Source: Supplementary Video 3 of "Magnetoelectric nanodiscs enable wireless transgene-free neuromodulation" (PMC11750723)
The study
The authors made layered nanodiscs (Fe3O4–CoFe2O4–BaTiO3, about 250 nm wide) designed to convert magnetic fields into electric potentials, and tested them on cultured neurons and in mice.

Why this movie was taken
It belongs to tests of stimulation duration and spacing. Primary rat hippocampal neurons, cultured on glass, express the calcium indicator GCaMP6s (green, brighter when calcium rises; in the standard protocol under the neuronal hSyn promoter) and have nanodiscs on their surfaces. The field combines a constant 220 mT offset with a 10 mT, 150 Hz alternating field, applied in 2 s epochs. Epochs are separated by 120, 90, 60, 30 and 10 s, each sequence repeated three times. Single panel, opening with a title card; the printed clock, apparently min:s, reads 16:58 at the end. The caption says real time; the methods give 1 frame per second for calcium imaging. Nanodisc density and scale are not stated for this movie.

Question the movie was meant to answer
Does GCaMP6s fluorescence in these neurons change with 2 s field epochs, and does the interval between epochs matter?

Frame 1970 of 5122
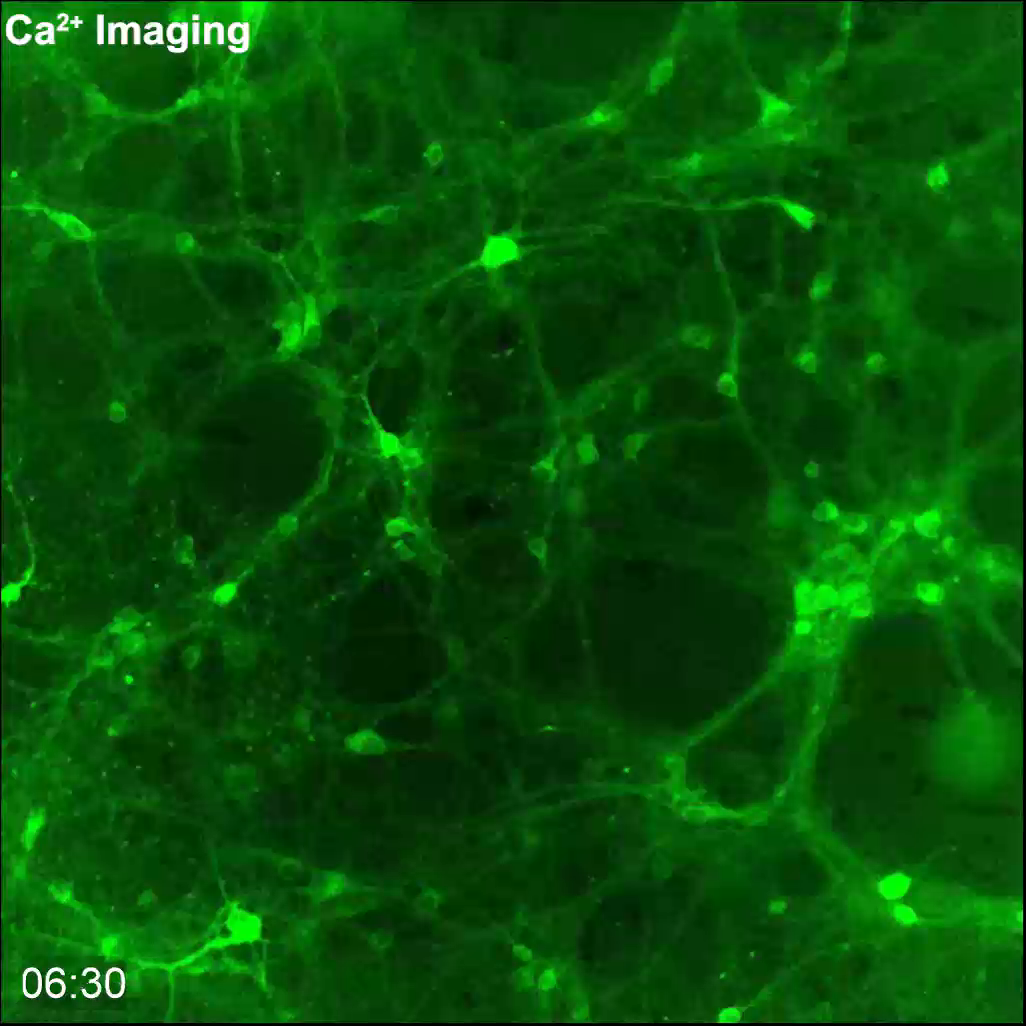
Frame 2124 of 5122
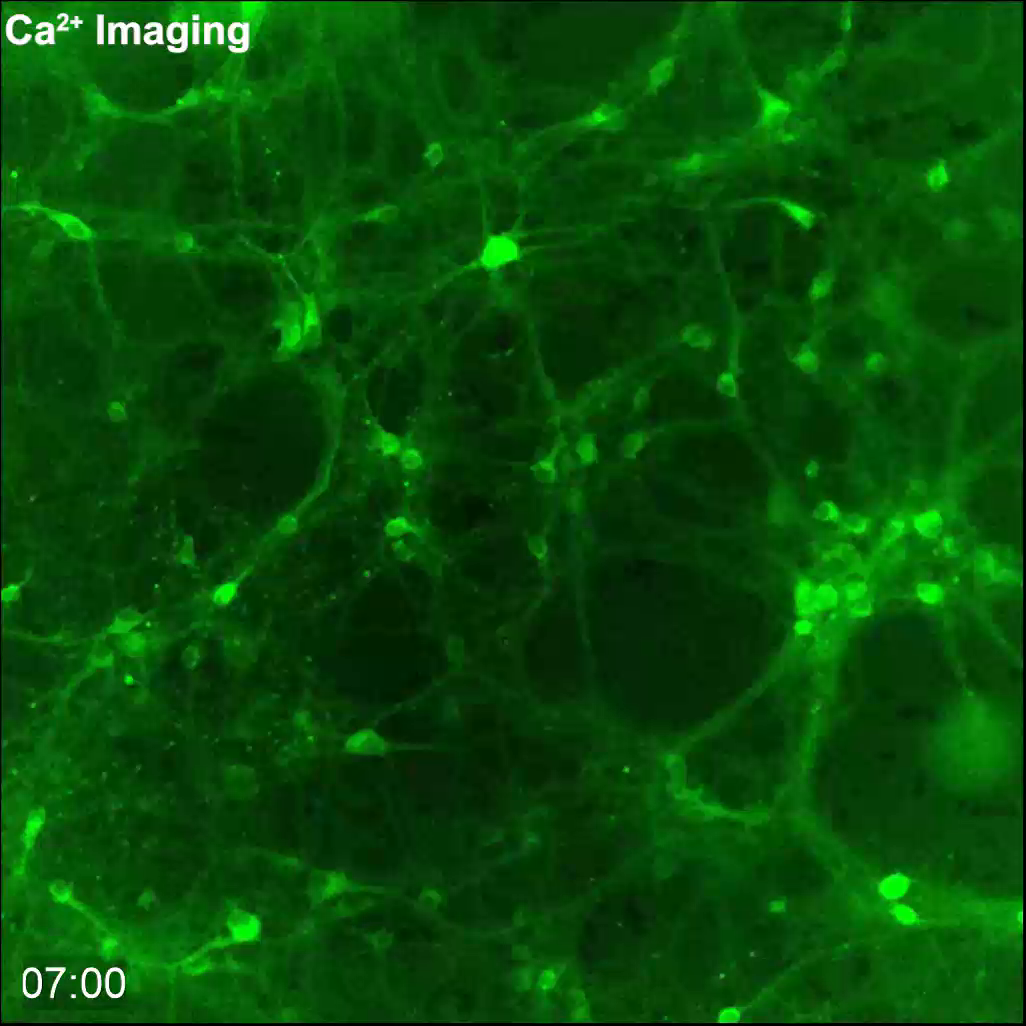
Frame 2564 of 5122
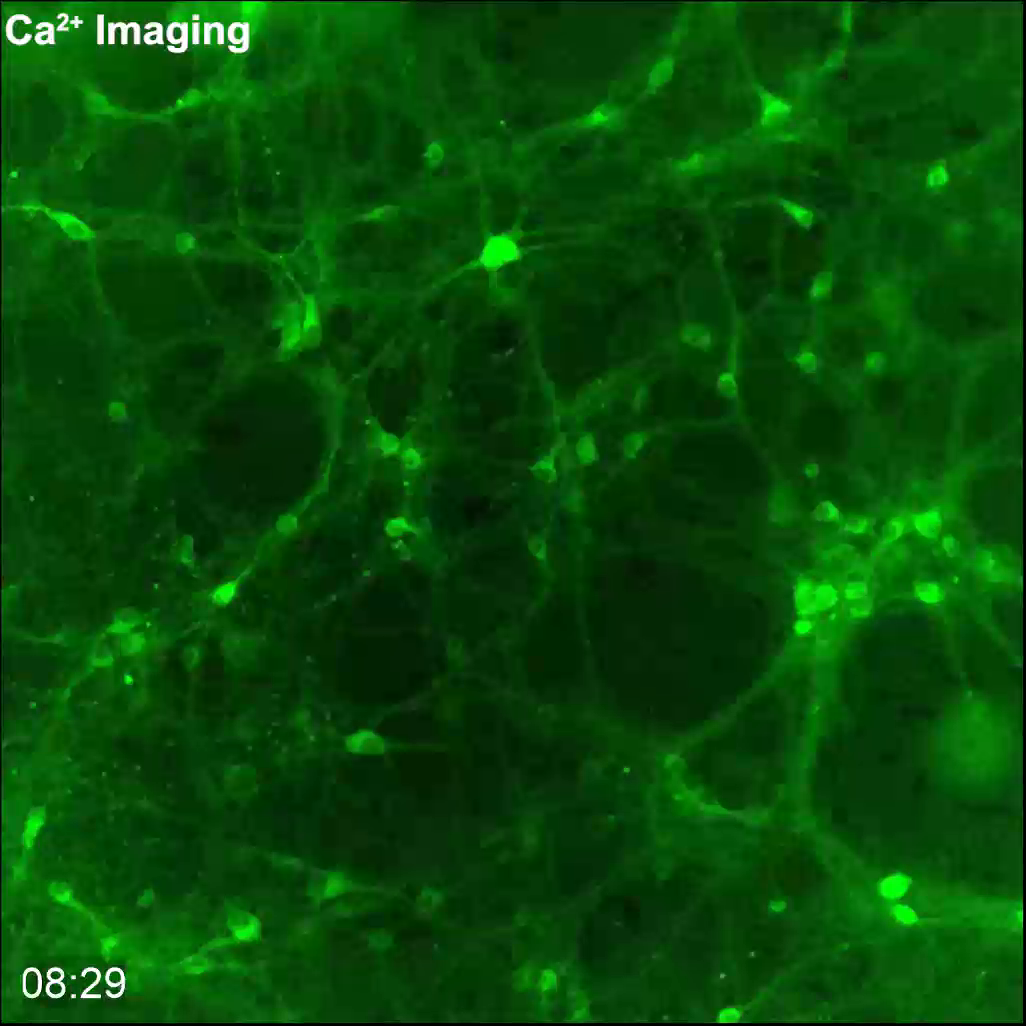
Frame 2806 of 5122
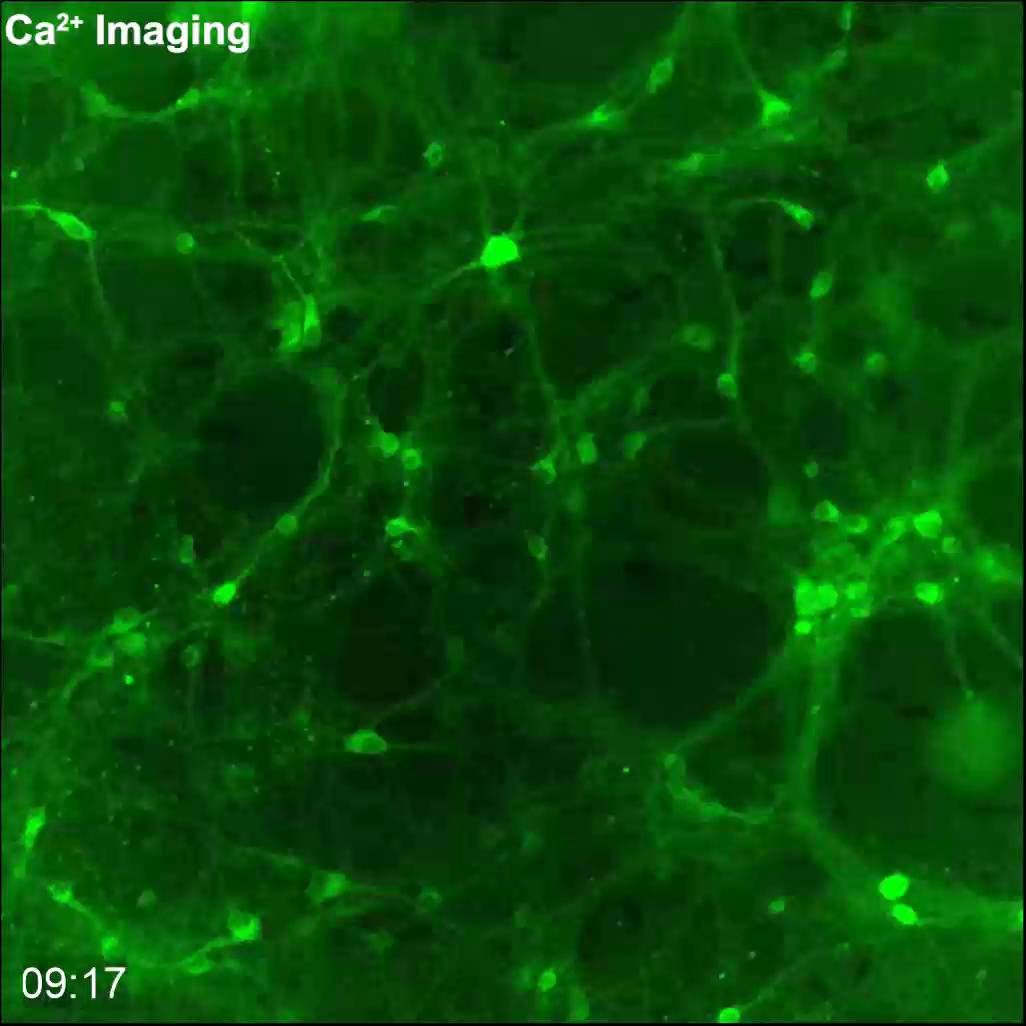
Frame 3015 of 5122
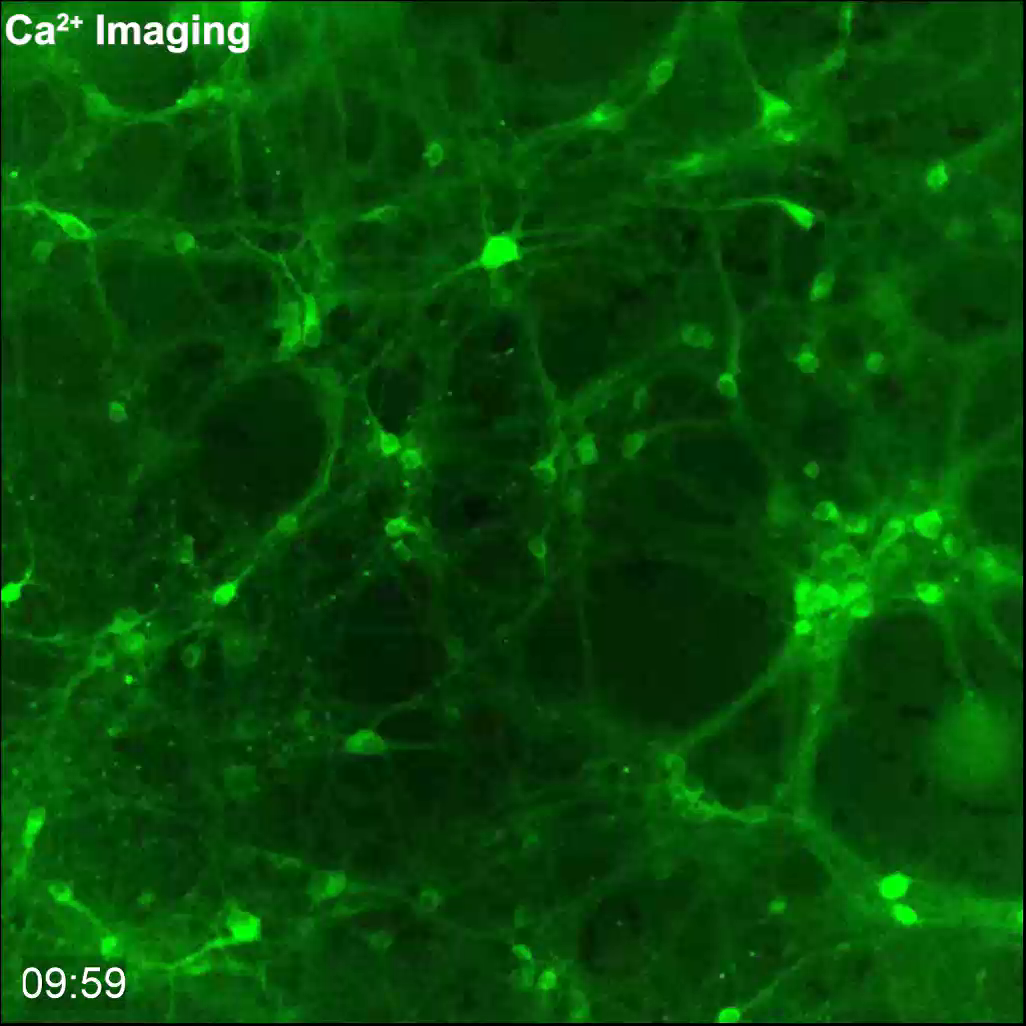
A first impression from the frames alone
Beaded, axon-like arbor is active around a leader neuron while the network ignores the field. Seen: at 07:27-07:31, 07:42-07:48 and about 08:40 a fine beaded arbor lights while the somata it surrounds stay near baseline. No parent soma is evident. In the 07:44 and 08:41 close-ups the beads lie along the left-of-centre soma, its loop-shaped dendrite and the soma below. This contrasts with the thick, smooth dendrites seen when that neuron itself fires (05:18, 12:39). The events fall in the quiet stretch around the first failed epoch (08:07). Faint extra lines at the loop may also be present at 08:12 and 09:41. Known: boutons give axons a beaded look, and perisomatic inhibitory axons can suppress burst initiation. Inference: this could be a local inhibitory axon that damps a core neuron, which might help explain why the 90 s epochs failed. Passing excitatory axon, neuromodulatory-like axon or beading from damage are alternatives.

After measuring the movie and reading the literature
A beaded fibre that stays dark during bursts
In one culture a fine beaded nerve fibre around a busy neuron lit up only three times in 17 minutes and gave no comparable signal in any of that neuron's 36 firing events, but its timing does not explain why some magnetic pulses failed.

The tests that would settle the first reader's idea (transmitter stain, tracing to a soma, GABA-A block) cannot be run on this movie. Those that could be run speak against it.

What is seen is solid. A fine beaded arbor around the left-of-centre core neuron lights in one fixed shape at about 07:28, 07:43 and 08:40. Two separate measures find these three events and no others above 6 SD; the suspected repeats at 08:12 and 09:41 fail. The core soma is unsaturated and changes little in all three.

The stronger finding is what the arbor does not do. In 0 of 36 core firing events and 0 of 16 field epochs does it pass threshold. Adding synthetic arbor signal to the burst frames shows how far this holds: 30% of a normal event would be found in 36 of 36 bursts, 20% in 13, 10% in none. A few spikes per burst could therefore be missed. Uncorrected bead brightness does rise in bursts, most at about 33 s, where the shape match is poor (r 0.17) but the score is still about 5 SD; glow from neighbours is the likelier cause.

A thin fibre and top-right branches follow the arbor in the quiet windows. The branches flash in 3 of 3 events, but also show two small other peaks and some burst signal, so one shared cell is only a possibility (about 0.35).

The idea that this arbor made the 90 s epochs fail is not supported. Of five epochs with no core response within 12 s, two had an arbor peak in the previous minute, 23 and 59 s earlier; three did not, two of them more than six minutes later. A core gap of 92 s has no arbor event, against 95 s for the gap with two. The stretch also contained a full burst at 510-513 s. Nor is avoidance of bursts shown: three events outside core activity would happen by chance about half the time.

No beaded arbor was found in four other movies, with a search of low sensitivity. The source paper plots cells: Fig. 2f and Supplementary Fig. 16 show burst-dominated averages with weak or absent responses at some epochs, and no bead signals. The nearest opened paper describes distal axonal firing in interneurons, lasting minutes in slices. What remains is one well-measured, sparsely active fibre: probably an axon, of unknown type and unknown effect.

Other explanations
1) Inhibitory axon that damped the core neuron and made 90 s epochs fail: about 0.05. For: surrounds the soma; core does not fire in 3 of 3 events; 2 of 3 events lie in the longest core gap (95 s). Against: 0 of 16 epochs coincide with arbor activity. Of 5 epochs with no core response within 12 s (486, 580, 672, 890, 922 s), 2 had an arbor peak in the preceding 60 s (23 and 59 s before); the other 3 were 151 s or more away. An equally long core gap (92 s, 182-274 s) has no arbor event and ends in a responding epoch.
2) GABAergic axon without such a role: about 0.45, a guess from shape and position; not testable here.
3) Passing excitatory axon of a poorly connected cell: about 0.35; subthreshold input is invisible.
4) Neuromodulator-like or ectopically firing axon: about 0.1; trains of 4-8 s are far shorter than the minutes in PMC3240177.
5) Fragmenting neurite: about 0.05; three reversible synchronous flashes argue against.
6) Glial process: about 0.05; hSyn promoter and beaded fibre argue against.
7) Artefact (debris, compression, drift): below 0.02; a drifting speck near x 550, y 730 appears in event 1 but the arbor recurs in place.
8) Apparent burst silence is only masking by bright neighbours: about 0.1 for signals of 30% or more (36 of 36 injected signals found), but open for weaker ones.
(2-6 share the identity question; 7-8 are separate.)

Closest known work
Nearest opened: PMC3240177, hippocampal and neocortical interneurons firing persistently from the distal axon. Same: axonal firing decoupled from ongoing input. Differs: slices, patch clamp, identified interneurons, minutes-long firing. PMC6664352 (opened in part): review; bouton calcium reports presynaptic activity and varies more than tenfold between boutons, which supports the bead reading. PMC10034414 (opened in part): paired recording of interneurons in rat hippocampal culture; no axon imaging in passages read. PMC12839610 (opened in part): cultured GABAergic neurons respond early and delay excitation; chemical stimuli, somatic imaging. Not opened, listings only: PMC3952511 (barrage firing and suppression of epileptiform activity), PMC6477507 (bouton calcium in culture). Left as new: only this single example, one beaded arbor without detectable signal in 36 core firing events and 16 field epochs of a nanodisc culture.

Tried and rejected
Plain template matching gave partial scores at 330 s and in bursts from overlapping dendrites. Raw ROI traces of single beads, the fibre and the top-right branches rise in bursts; local contrast removes most but not all of it. Soma saturation, bead activation in every burst and the 08:12/09:41 repeats were tested and rejected. The first all-movies search returned nothing, the second printed only the main movie; the others were rerun singly. A top Video 5 spot was a one-off transient with a blank picture.

